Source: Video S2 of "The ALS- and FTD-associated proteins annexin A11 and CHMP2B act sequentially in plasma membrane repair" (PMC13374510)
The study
The authors damage the plasma membrane of cultured human cells with a laser or a pore-forming toxin, and test how repair proteins, including the ESCRT-III subunit CHMP2B, respond.

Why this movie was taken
It follows membrane leakiness and CHMP2B in the same cell. CAL-51 cells (human breast cancer line) stably express wild-type CHMP2B tagged with mEGFP through a flexible linker (CHMP2B-L-mEGFP, green). Propidium iodide (PI, magenta, 160 µg/ml) is in the medium; it is a nucleic acid binding dye used to report plasma membrane damage. A multi-photon laser (800 nm) ablates a single pixel (0.09 µm²) at the plasma membrane at T = 0; an arrowhead marks the site. Single merged panel, after an opening title card. Live imaging at 37 °C, one frame every 5 s, with ablation after the first 5 frames according to the methods; the printed clock ends at 1200 s. Scale bar 5 µm.

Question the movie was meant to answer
After a laser wound, when and where does PI signal change, when and where does CHMP2B signal change, and how do the two compare in time?

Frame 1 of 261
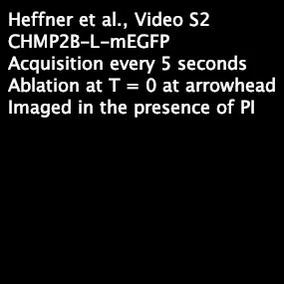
The system is the plasma membrane of a CAL-51 breast cancer cell and the machinery that reseals it. An intact bilayer keeps millimolar extracellular calcium out of a cytosol holding roughly 100 nM, and a hole lets calcium rush in. In other cells, that influx recruits annexins and ALG-2, and ALG-2 with ALIX brings in ESCRT-III. CHMP2B is one ESCRT-III subunit. These proteins wait in the cytosol as closed, soluble monomers, then open and polymerise on membrane into filaments that, with the ATPase VPS4, constrict and cut membrane necks, and may shed damaged patches outward.

Two reporters share this cell. CHMP2B-L-mEGFP shows where the subunit gathers. PI is normally kept outside and brightens on binding RNA or DNA, so its signal reports entry through a wound; because bound dye stays bright, a plateau, more than a loss, would suggest resealing. The laser wound will test whether CHMP2B arrives while the membrane still leaks or after entry slows, and whether it gathers only at the wound.

No cell is visible yet: this frame is a title card, confirming the reporter, PI and the 5 s interval. The resting distribution of CHMP2B and the intactness of the membrane remain to be seen.

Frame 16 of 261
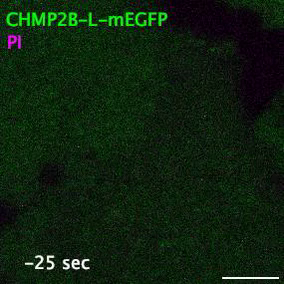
Before wounding, the cell holds CHMP2B in reserve. At -25 s CHMP2B-L-mEGFP is weak and spread through the cell, with no clear punctum or rim at the plasma membrane, as expected if most subunits are soluble, closed monomers. A few faint brighter specks barely exceed the noise, so small endosomal ESCRT assemblies can't be excluded. A broad area on one side, roughly a quarter brighter in CHMP2B, ends at a smooth convex border with a void on it; it may be a neighbouring cell that expresses more of the reporter, though a nucleus or a thicker part of the same cell is possible. The round void about 2 µm across, which excludes CHMP2B, is probably a vacuole or a gap at the cell's edge.

The plasma membrane appears intact: PI gives a very faint haze in the cell-free spaces between this cell and its neighbours, but no bright nucleic acid-bound signal inside. The dye is therefore available outside and kept out, so later local brightening can be read as entry. This single time point sets the baseline; it does not show how stable it is.

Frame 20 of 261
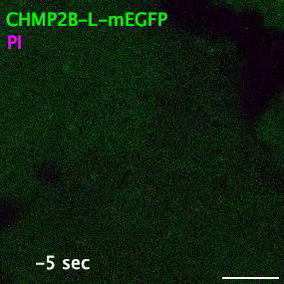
The unwounded cell holds steady: from -25 s to -5 s its membrane keeps PI out and CHMP2B-L-mEGFP stays diffuse, so the baseline the last note could not vouch for is stable over these 20 s. No PI brightens inside the cell, which means that imaging alone is not making it detectably leaky. CHMP2B forms no growing focus. Most of its faint specks come and go between frames like noise, but a weak patch near the margin facing the cell-free space recurs in most frames, so it may be a small endosomal pool or a fold of membrane.

The round void also persists with little change in size, and its faint haze resembles that of the cell-free spaces. That slightly favours a pocket open to the medium over a sealed vacuole, though the signal is too weak to decide. A lasting rise in either reporter after ablation can therefore be set against a quiet resting state.

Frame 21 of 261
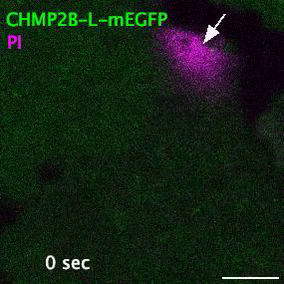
The laser has breached the plasma membrane, and PI is pouring into the cytoplasm and brightening there, probably on RNA. Between -5 s and 0 s a PI-bright zone appears beneath the marked site, spanning about 7 µm along the margin and fading over about 5 µm inward. The medium outside stays dark, so the signal reflects dye bound inside the cell. Freely diffusing PI would probably cross the cell within seconds; the steep gradient suggests that abundant binding sites slow it near the hole, although the delay between the laser pulse and this image is not known. The PI zone is therefore much larger than the wound itself. A small dark spot within it may be an organelle that excludes the dye. A rounded lobe across the cell-free space, about 10 µm away, also gains a weak PI signal although the cytoplasm in between has little; it may be joined to this cell out of plane.

Calcium presumably enters through the same hole, but CHMP2B-L-mEGFP shows no clear new focus at the wound and remains diffuse elsewhere. The weak patch noted earlier lies close to this site, so a faint speck there cannot count as recruitment. Leakage thus precedes any detectable CHMP2B assembly; one frame cannot show whether entry is already slowing.

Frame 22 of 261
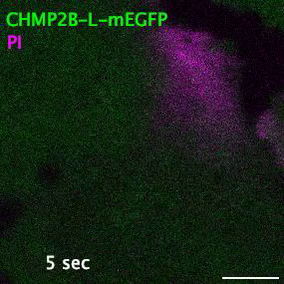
PI is still entering while dye already inside spreads through the cytoplasm. The PI signal summed over the field nearly doubles between 0 and 5 s, so the hole stayed open for at least part of this step, unless dye already inside simply brightened as it bound. The front moves from about 5 to 10 µm inward as the zone beneath the wound dims by about a sixth. Local dimming at the hole therefore does not mean that entry has stopped: binding probably slows the dye but is reversible, or its RNA carriers move, so spread outpaces supply at the margin.

The spread is lopsided, running parallel to the margin and stopping near the area richer in CHMP2B. A border with another cell or a nuclear envelope could block it there. The separate-looking profile across the cell-free space also brightens strongly with PI; it is probably a lobe joined out of plane, although a leaky neighbour is possible.

CHMP2B-L-mEGFP still forms no convincing new focus. The faint specks at the wound were already present at 0 s, so detectable assembly lags the leak by more than 5 s.

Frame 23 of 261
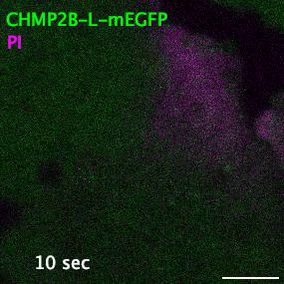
PI that has already entered keeps spreading and thinning, while fresh entry has largely stopped. After nearly doubling in the previous step, the PI signal summed over the field stays flat from 5 to 10 s. Its brightest zone dims and its faint front reaches roughly 12 to 16 µm from the wounded margin, depending on direction. Cytoplasm along part of that margin has lost most of its PI signal. A wide-open hole should keep the nearby cytoplasm brightest and the total climbing, so the leak has probably slowed sharply. A strip of PI still touches the margin, however, so slight entry may continue, and dye leaving the focal plane could hide some of it.

The border with the CHMP2B-richer area still holds. I earlier offered the nuclear envelope as a barrier, but PI is small enough to pass nuclear pores and would bind DNA, so a cell-cell border now looks somewhat likelier, unless cytoplasmic RNA is holding the dye back.

CHMP2B-L-mEGFP shows no convincing focus; the faint patches at the margin were already there. The drop in entry thus precedes any detectable CHMP2B assembly.

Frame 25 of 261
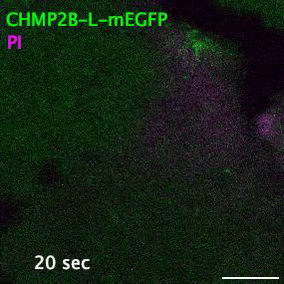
The cell now gathers CHMP2B at the wound, 15 to 20 s after the breach. At 15 s CHMP2B-L-mEGFP rises in patches along the wounded margin, and by 20 s these form a bright focus with a weaker tail, about 3 to 4 µm long and 2 µm deep. This clearly exceeds the weak pre-wound patch, so it counts as recruitment. Calcium acting through ALG-2 and ALIX probably drives it, though neither is labelled. The zone is far wider than the ablated pixel, so CHMP2B may coat surrounding damaged membrane or vesicles gathered beneath it.

PI keeps thinning and has mostly left the cytoplasm under this focus, so the main influx fell before CHMP2B accumulated. An earlier step probably limited the leak, leaving CHMP2B to finish sealing or remove damaged membrane; a residual leak is not excluded. My opening expectation of a PI plateau was too simple, because spreading dye dims locally.

A tiny CHMP2B speck deeper in the cell persists from 10 s, possibly an endosome.

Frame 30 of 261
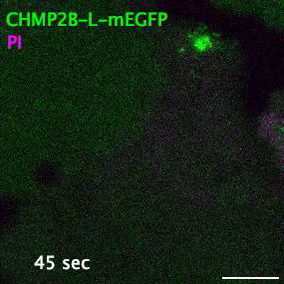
The cell builds and condenses its CHMP2B assembly after most PI entry has stopped. CHMP2B-L-mEGFP brightens steeply from 20 to about 35 s, then changes little in brightness while its diffuse tail fades, leaving a compact core nearly 2 µm across just inside the margin. Subunits probably join polymers on damaged membrane or clustered vesicles, but contraction of that membrane could also compact the signal. A satellite CHMP2B speck about 2 µm away persists from 30 s, so assembly extends beyond the main focus. The tiny speck deeper in the cell fades by about 35 s.

PI keeps thinning rather than vanishing: by 45 s it is about a tenth of its 0 s level beneath the wound and a quarter of its 5 s level farther in, and a weak signal now reaches the deep cytoplasm. It does not rebrighten at the wound, so any remaining leak is too small to detect. Spread through the cell volume probably explains the dimming; bleaching may contribute.

In the PI-positive lobe about 10 µm away, a CHMP2B speck appears by 30 s and is still present at 45 s, perhaps marking damage or calcium-driven recruitment there.

The CHMP2B-richer area stays at its pre-wound PI level, although dye has lain against its smooth convex border for about 40 s. That favours a neighbouring cell with its own intact membrane.

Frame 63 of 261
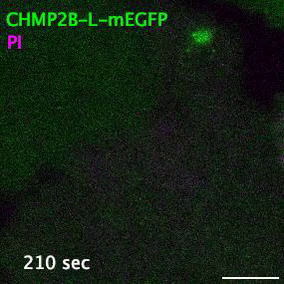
The cell keeps its CHMP2B assembly for more than two minutes, then loosens it while the membrane stays tight to PI. Total CHMP2B at the wound falls by about a quarter from 45 to 65 s as the diffuse tail goes, after which the core stays compact and bright to about 145 s. Between 150 and 165 s its peak drops by about a third while it widens and its total changes little, leaving a grainier patch still about 2 µm across. Coated membrane is therefore spreading out more than it is losing subunits; focal drift could contribute. Small satellites beside it persist but weaken. The assembly also sits roughly 0.5 µm closer to the cell-free space, as the surrounding edge appears to advance.

PI shows no local rise beneath the wound, so the loosening brings no detectable new leak there. Deeper in, faint PI creeps up slightly and broadly, with no gradient from the wound; redistribution or focus would explain this, though a very slow leak is not excluded.

The CHMP2B-richer area still gains no clear PI, and the void on its border now looks like an irregular gap. Both strengthen the reading that it is a neighbouring cell.

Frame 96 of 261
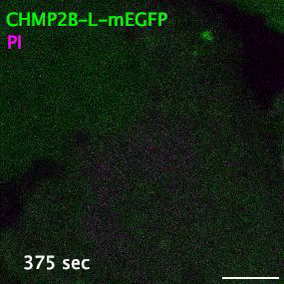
The cell is dismantling most of its CHMP2B assembly while the wound stays closed to PI. CHMP2B-L-mEGFP at the focus falls by about three quarters between 210 and 265 s, then the focus shrinks more slowly from nearly 2 µm to about 1 µm across. The diffuse pool changes much less, and a small satellite stays visible almost 2 µm away, so bleaching or focal drift alone fits poorly. VPS4 probably recycles subunits to the cytosol, though shedding or internalising coated membrane could also remove them. At 350 to 375 s the remnant looks patchy and slightly brighter, perhaps a few vesicles or membrane folds that keep their coat; this is close to the noise.

PI does not rebrighten beneath the wound, so the barrier holds without the full CHMP2B assembly. Deeper in, PI now fills a broad rounded zone, brighter than the surrounding cytoplasm and still rising slightly. This is less like a fading RNA-bound residue and more like a nucleus slowly taking up dye.

The void now lengthens into a cleft along the CHMP2B-richer area, strengthening the case that this area is a neighbouring cell.

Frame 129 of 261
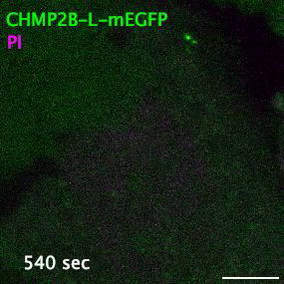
The cell keeps a small remnant of its CHMP2B assembly, so the fast dismantling has given way to slow reorganisation. From 375 to 485 s CHMP2B-L-mEGFP persists as a patch about 1 µm across; by 510 to 540 s it resolves into two sharp puncta 0.5 to 0.6 µm apart, with the weaker satellite now closer beside them. This supports the earlier suggestion of a few coated vesicles or membrane folds; focal shift could also sharpen them. Persistent polymer or endosomes that retain ESCRT-III are both possible.

The remnant moves about 1.6 µm toward the neighbouring cell over 165 s. A dark pocket there and the satellite shift the same way by only about 0.6 to 0.9 µm, and the wounded margin starts to draw back by a similar amount. Part of the movement is therefore shared with the retreating margin, but the remnant also shifts relative to its surroundings.

PI stays absent beneath the wound, so the barrier holds. Deeper inside, the rounded PI zone sharpens and brightens slightly while the cytoplasm around it fades, which favours a nucleus slowly gaining dye over RNA-rich cytoplasm.

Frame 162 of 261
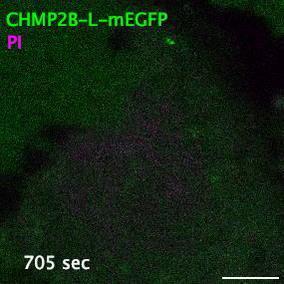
The cell still holds its last CHMP2B in two puncta, which now behave like small coated compartments joined together. From 540 to 705 s they close from 0.5 to 0.6 µm to about 0.4 µm apart and the pair repeatedly changes orientation, yet it stays together and loses only about a fifth of its peak brightness; the weak satellite disappears. Tethered vesicles or one folded membrane with two coated spots would explain this, and stable polymer or slow VPS4 turnover could keep them bright.

The pair also moves about 1.6 µm toward the neighbouring cell while the dark pocket there hardly shifts. The margin beside the cell-free space draws back by about 1 to 2 µm over the same time, so the retreating edge probably carries the pair with it; active transport is possible but not needed.

PI does not return beneath the wound. Deeper inside it occupies a rounded, CHMP2B-poor zone roughly 12 to 15 µm wide with patchy brighter spots. This zone keeps brightening while the surrounding cytoplasm dims, favouring a nucleus slowly gaining dye already inside the cell, although slow new entry isn't excluded.

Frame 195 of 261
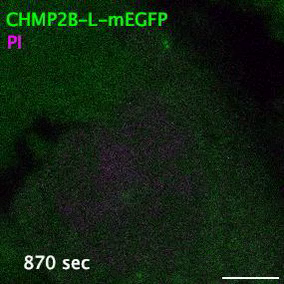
The cell keeps its last CHMP2B as a joined pair of puncta that no longer travels and is now beginning to fade. The pair wanders within about 0.7 µm from 705 to 870 s, turning repeatedly at a spacing near 0.4 µm, so active transport finds no support; tethered vesicles or a small membrane fold jostled by the cytoplasm fit better. CHMP2B is bright to about 790 s and weaker by 870 s. Slow removal by VPS4 or focal drift could explain this, as the dark pocket nearby also fades from view. The wounded margin keeps drawing back, though more slowly, by another 1 µm or so.

PI does not return at the wound, so the seal still holds. Its deeper pool stays patchy and slowly brightens, and from about 790 s one patch, 2 to 3 µm wide, persists in nearly the same place. That favours PI redistributing to nucleic acid-rich sites, perhaps a nucleolus, but does not prove the zone is a nucleus.

The neighbouring cell extends a small lobe into the cleft, which narrows and changes shape, consistent with ordinary edge motility.

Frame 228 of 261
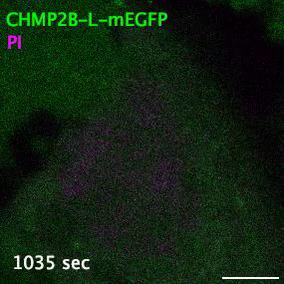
The cell's last CHMP2B pair leaves its resting place abruptly, without PI returning at the margin. The pair stays put to 890 s; by 905 s a CHMP2B spot of similar brightness lies about 3 µm away, along the narrow tip of the cell beside the neighbour. It lingers near there to about 925 s, then is seen still farther off at 930 s and is no longer visible by 935 s, near the limit of the view. The printed label hides part of this path, so identity is probable, not certain. Movement rather than stripping by VPS4 therefore explains why the pair leaves the wound. A released tether, transport or pull from the retreating margin could drive it; its later fate is unknown. The diffuse pool persists, with only inconstant specks along the margin.

PI shows no rise at the margin, but it rearranges and strengthens deeper inside, by about 15% across the rounded zone. The patch I linked to a nucleolus fades by about 970 s, and from about 985 s two others, roughly 7 µm apart, grow clearer. A fixed nucleolus no longer fits; a nucleus rotating or shifting through focus, or mobile nucleic acid-rich material, does.

The neighbouring cell's lobe now looks like an island in the cleft, consistent with continued edge motility.

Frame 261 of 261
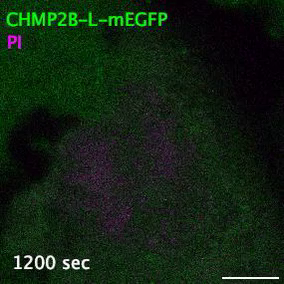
The wounded cell ends the movie resealed to PI at its margin and without a recognisable CHMP2B assembly in view, while PI deep inside turns and keeps brightening. Between about 1065 and 1175 s the two PI-rich patches circle a common centre in opposite directions, each by about 2 µm, and the whole pattern matches a turn of roughly 35° better than any simple shift. This fits a rotating nucleus carrying labelled nucleoli or chromatin, a motion that actomyosin drives in Caco-2 cells [PMC12387757]. The patches also change shape, so tilt through focus or moving cytoplasmic RNA remains possible. PI across the rounded zone gains about another 10% while the cytoplasm slightly dims, as redistribution of dye already inside would produce; PI does not rise at the margin, which has drawn back past the original wound site, though very slow entry can't be excluded.

CHMP2B-L-mEGFP stays diffuse. Overall, PI entry is evident at 0 s, its total stops rising by 10 s, and a slow nuclear-like uptake follows; CHMP2B gathers from 15 to 20 s, reaches its plateau near 35 s and mostly disperses by 265 s. That order suggests completion or remodelling of a repair begun by faster steps, but timing alone cannot prove function.

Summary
A breached plasma membrane lets in calcium, which in other cells recruits annexin A7, ALG-2, ALIX and then ESCRT-III to the damage [PMC6491720]. Before wounding, this CAL-51 cell kept PI out and held CHMP2B diffuse (-25 to -5 s). At 0 s PI entered at the wound and bound inside, probably to RNA. Its total signal nearly doubled by 5 s, was flat by 10 s and then fell as the dye spread, so net entry had largely ended by 5 to 10 s. CHMP2B gathered there at 15 to 20 s and condensed into a core nearly 2 µm across, reaching its plateau near 35 s. The core held to about 145 s, loosened by 165 s and mostly dispersed between 210 and 265 s, probably through VPS4 recycling, shedding or internalisation. A remnant resolved into two puncta by 510 to 540 s. The pair left its place at 890 to 905 s, moved about 3 µm along the cell's tip and was out of sight by 935 s. From about 375 s the wounded margin drew back by roughly 4 µm. PI never rebrightened at the margin, so the barrier apparently held after the coat dispersed, while PI in a rounded, nucleus-like zone rose about 2.5-fold from 45 s to the end. A neighbouring cell richer in CHMP2B stayed almost free of PI.

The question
The movie answers the order of events clearly for this one cell, but the moment of sealing only partly. PI rises at the wounded margin in frame 21 (0 s), keeps entering to frame 22 (5 s), and stops accumulating overall by frame 23 (10 s) as it spreads inward and dims at the margin. A second, slow PI change follows far from the wound, in the nucleus-like zone, to the end. CHMP2B rises at the wound in frames 24 to 25 (15 to 20 s), nears its maximum by frame 28 (35 s), and mostly disperses by frame 74 (265 s). CHMP2B therefore accumulates after most PI entry has ended and outlasts it at that site. Dye spread, binding and focus also change PI, and a slow leak could go undetected. Timing alone cannot show that CHMP2B seals the hole.

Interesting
1. A CHMP2B speck appears by 30 s in a PI-positive lobe roughly 10 µm from the wound, which already gained weak PI at 0 s. Calcium or membrane damage may trigger ESCRT-III away from the hole. Confidence is moderate for the speck, low for the cause and for the lobe belonging to this cell. Volumetric imaging with a calcium indicator and a membrane marker would test it.

2. The last CHMP2B persists for minutes as paired puncta about 0.4 to 0.6 µm apart that jostle together, then departs within about 15 s while still visible. They could be tethered vesicles or a small fold carrying stable polymer. Confidence is high for the pair, moderate for its departure because the printed label hides part of the path, and low for its identity. Photobleaching recovery, VPS4 inhibition and correlative electron microscopy would separate turnover from compartment type.

3. PI-rich patches form within a rounded, CHMP2B-poor zone that brightens throughout and turns by roughly 35° between 1065 and 1175 s. A rotating nucleus slowly labelled by dye already inside would explain this. Confidence is moderate for the turn and the nucleus, low for the source of the dye, since slow entry also fits. A histone marker, PI washout after sealing, and actin, myosin or dynein inhibition would test it.

